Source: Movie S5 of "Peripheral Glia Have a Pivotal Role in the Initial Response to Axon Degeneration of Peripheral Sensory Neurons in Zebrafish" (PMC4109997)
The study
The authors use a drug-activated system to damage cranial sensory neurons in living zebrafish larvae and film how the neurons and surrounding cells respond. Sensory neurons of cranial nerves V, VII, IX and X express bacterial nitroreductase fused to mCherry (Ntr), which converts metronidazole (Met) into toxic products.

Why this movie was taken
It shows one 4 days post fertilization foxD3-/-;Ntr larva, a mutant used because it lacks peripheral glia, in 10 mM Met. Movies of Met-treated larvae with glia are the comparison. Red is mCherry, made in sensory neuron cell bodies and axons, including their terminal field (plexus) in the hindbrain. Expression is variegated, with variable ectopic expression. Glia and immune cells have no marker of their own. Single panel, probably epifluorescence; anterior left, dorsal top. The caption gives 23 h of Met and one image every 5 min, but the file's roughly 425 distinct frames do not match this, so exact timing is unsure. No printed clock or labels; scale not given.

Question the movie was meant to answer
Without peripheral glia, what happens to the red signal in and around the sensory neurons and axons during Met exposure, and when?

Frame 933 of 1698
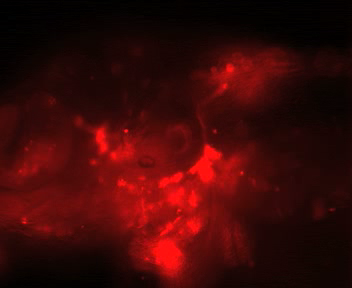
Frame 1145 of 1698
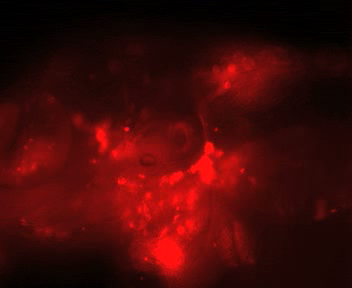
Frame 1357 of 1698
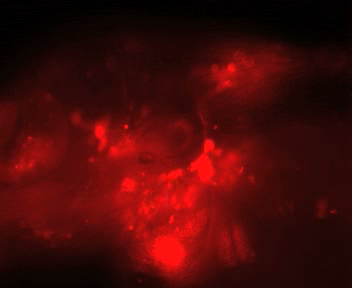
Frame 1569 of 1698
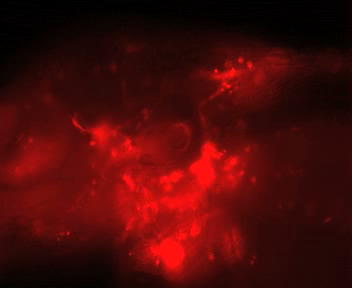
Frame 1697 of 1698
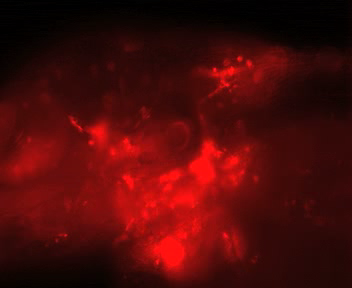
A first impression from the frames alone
A small body that stayed in place for hours suddenly crawls to an injured cell group and disappears there. Seen: the body stays almost fixed from about 333 to 1540, stretching and rounding in place, then moves anteriorly by about two of its diameters in roughly 25 min (notes) to the anterior cell group and is lost from view. Neighbours stay put, so this is not stage drift. Known: macrophages pick up mCherry from dying Ntr cells and can switch between sessile and migratory states. Inference: a debris-laden phagocyte may have been released to a newly injured target, so some scavenging could occur without peripheral glia. A motile ectopic cell is also possible. The field jumped in focus between 1406 and 1454, before this movement.

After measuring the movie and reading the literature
A resting red cell wanders off, not disappears
In one larva, one small red cell that sat near the ear for most of a day moved to the edge of a damaged nerve cell group, paused for about two images, then most likely left and settled out of focus, so it probably did not vanish there.

This concerns one red body in one larva without peripheral glia. Its identity, the cause of its movement and any uptake are untested: there is no marker, no depth information, and neither of the two other red movies showed a scored rest-and-go event.

The long rest is roughly real. After removing drift, the body stayed within about a pixel of its place over frames 361-740 and 880-1390, mid-range among eleven other spots. But it crept 5 px over the second span and was livelier than ten of eleven at 1470-1545. It was present and jittering in frame 1 and shifted dorsally at about 217-340. Two sideways swings were whole-field drift.

The departure is real. From 1546 it moved about 21 px to the edge of the trigeminal group while registration moved no more than 0.25 px.

The disappearance is most likely an illusion. Subtracting the static scene shows a blob pausing at gV's edge at 1573-1582, turning dorsally, blurring and resting 35-40 px above. Only one blob was over threshold at each sampled frame from 1486 to 1606, and the edge returned from +32 to +2-3. Against continuity, later steps are 7-14 px and the signal fell by a third in one image; against a clean exit, gV's core stayed +7 and spots across gV brightened later, probably through shape change. I give 0.85 to one continuous object.

A macrophage is likeliest (0.7). Small red bodies move in S1, and the authors report that red motile cells fail to appear in macrophage-poor panther larvae. Yet at least one unexamined red spot moves in S4, and this body was red at frame 1, so an ectopic cell or transported fragment remains possible. The newly-injured-target idea is not supported: gV brightened hours earlier and then stayed flat. Scavenging is neither shown nor excluded.

If images change every 6 file frames, departure falls at 21.5 h of 23.6 h; the track supports this, a whole-frame test did not.

Fig 8A seems to show the body, unmarked, at all four times, ending before it leaves. The paper reports late red motile cells, not this one. The nearest opened work shows labelled microglia approaching, clearing and leaving a dead neuron; leukocytes reaching axons without glia are also known. What remains new is a single unmarked instance, with a corrected ending. Testing needs mpeg1 labelling, z-stacks and glia-bearing siblings.

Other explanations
1. Motile ectopic Ntr-mCherry cell or other skin/crest-derived cell: about 0.15. For: red at frame 1; ectopic expression documented; a moving red spot in S4. Against: active after about 21 h in a prodrug toxic to Ntr cells.
2. Neutrophil: about 0.06. For: mpx:gfp cells move here, some confined to small areas. Against: a rest of about 17 h would be unusual (established knowledge).
3. Dead fragment pushed or carried by an unseen cell: about 0.06; hard to separate from a macrophage with red cargo.
4. Drift, focus or codec artefact: about 0.03. Against: registration within 0.25 px on the first leg; focus change (1406-1470) ended before; path spans many images.
5. Separate question - two objects, one entering gV as another leaves: about 0.12. For: long steps, signal drop, blur. Against: one blob at every sampled frame.
6. Separate question - absorbed at gV, as the title implies: about 0.05 (possible only if 5 is true).

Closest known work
NEAREST OPENED: PMC4553390 (passages): labelled zebrafish spinal microglia go to a killed neuron, clear it (average 86 min) and migrate away. Same: approach, stop, departure. Differs: identity and uptake shown, CNS, no glia-less mutant; here about 10 min at gV's edge, no uptake shown. Left as new: only that one unmarked red body does an approach-and-leave trip in a foxD3 mutant after a long rest.
PMC4109997 (opened): same movie; red motile cells late in foxD3-/-;Ntr and absent in panther; no single-cell behaviour.
PMC3780720 (passages): leukocytes reach cut lateral line axons without glia, even in greater number; laser injury, labelled cells.
PMC6413720 (passages): peripheral resident macrophages move at rest, go to tail wounds, are reduced in panther.
PMC7820375 (passages): local macrophages enter injured neuromasts within 20 min and take up debris.
PMC10110399, PMC6328554: abstracts only.

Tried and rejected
Fixed-window tracker after 1585 jumped to gV structure (94,131), a false merged end; replaced by background-subtracted tracking. A second small-window tracker lost the body during the trip (net 8.6 px), also discarded. Swings at 750-850 and 1410-1470 as cell movement: field drift. Focus jump as cause: ended about 80 frames earlier. New injury at gV: flat brightness after about 750. Cadence by whole-frame parity: inconclusive. Not done: cell-by-cell tracking in S1 and S4, including the moving S4 spot.

